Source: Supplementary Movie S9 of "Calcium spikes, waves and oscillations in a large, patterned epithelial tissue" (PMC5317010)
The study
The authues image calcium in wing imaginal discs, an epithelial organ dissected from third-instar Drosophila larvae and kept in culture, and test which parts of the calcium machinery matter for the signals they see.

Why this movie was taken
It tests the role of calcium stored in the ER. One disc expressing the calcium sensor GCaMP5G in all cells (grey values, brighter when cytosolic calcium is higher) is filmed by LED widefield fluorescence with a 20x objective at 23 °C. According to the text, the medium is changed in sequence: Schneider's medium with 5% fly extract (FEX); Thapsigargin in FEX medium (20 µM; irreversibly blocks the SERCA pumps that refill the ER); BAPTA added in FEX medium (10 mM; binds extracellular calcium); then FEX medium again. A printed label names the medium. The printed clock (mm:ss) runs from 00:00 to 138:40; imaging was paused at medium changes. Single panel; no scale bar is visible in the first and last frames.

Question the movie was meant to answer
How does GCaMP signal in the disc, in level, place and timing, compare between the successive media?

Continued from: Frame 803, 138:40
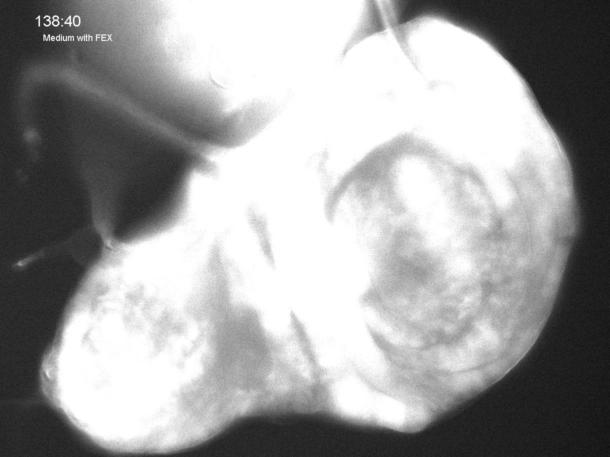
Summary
Disc cells keep cytosolic calcium low by pumping it into the ER through SERCA or out across the plasma membrane. In FEX (00:00 to 42:40), regions of pouch, rim, hinge and notum fired and recovered repeatedly. Waves crossed the pouch, mostly inward from the ventral rim (06:20–14:00 and 35:20–41:20), once from two fronts that merged (24:00–29:00), each cell staying high for about two minutes. In thapsigargin, calcium rose first at the rim and outer strand (45:40), then across the disc. A ragged front still moved inward through the pouch (47:00–49:40), and the hinge fold peaked last (51:00). In BAPTA, exposed edges fell first (52:40) and the hinge fold later, nearly all by 54:40; the disc was then quiet to 62:40, near its resting level. Renewed FEX brought calcium back at the edges (65:00), in the notum and nearby hinge (65:20), then in the pouch centre and hinge fold within 20 seconds. The disc stayed overloaded to 138:40, drifting slowly down without visible cycling. It shortened when calcium stayed high and partly lengthened in BAPTA. Probably, SERCA-refilled stores permit repeated firing, while entry from outside sets the sustained level.

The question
The movie answers this clearly for overall level and place, and partly for timing and cause. FEX gave moderate, regional, recurring signals (00:00–42:40). Thapsigargin gave a high, tissue-wide rise carrying a last inward front (45:40–51:00). BAPTA gave a low, uniformly quiet state (57:40–62:40). Renewed FEX gave the highest level, saturated over about half of the view at first, with no visible waves (65:20–138:40). Timing is incomplete because medium changes were not filmed and saturation could hide small oscillations. Time in culture alone is an unlikely cause of the lost cycling, since another disc of the same study (Movie S7b) still fired at 113 minutes on its clock in FEX. SERCA knockdown also abolishes disc waves in other work (PMC4980486). Here, store refilling as the requirement remains likely but unproven: one disc met the treatments in sequence, without a vehicle control or a BAPTA-only test.

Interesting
First, an inward pouch front persisted minutes into thapsigargin (47:00–49:40), starting on the side opposite the trachea where several FEX waves also began. Residual stores may still support gap-junction spread, or the drug may simply have reached inner cells later. I am confident of the order, not the cause. Gap-junction knockdown (Inx2) or IP3-receptor knockdown, with faster imaging, would separate these.

Second, renewed FEX drove calcium well above the level in thapsigargin. Longer store depletion may have opened more store-operated channels, as in fly neurons given calcium back after thapsigargin (PMC5087660). But the thapsigargin rise was cut short by BAPTA, and BAPTA may have damaged junctions or membranes. The difference is clear; its cause is uncertain. Stim or Orai knockdown, a membrane-integrity dye and thapsigargin without BAPTA would test this.

Third, disc length followed calcium. The notum tip and ventral rim drew together by about 2% in thapsigargin, moved partly apart in BAPTA, then drew in by about 4% by 75:00 and slowly further. The reversal makes drift or simple settling unlikely and suggests calcium-driven actomyosin contraction, with moderate confidence, as osmotic effects of the media or tilting could contribute. Three-dimensional imaging with a myosin reporter and Rho-kinase inhibition could decide.

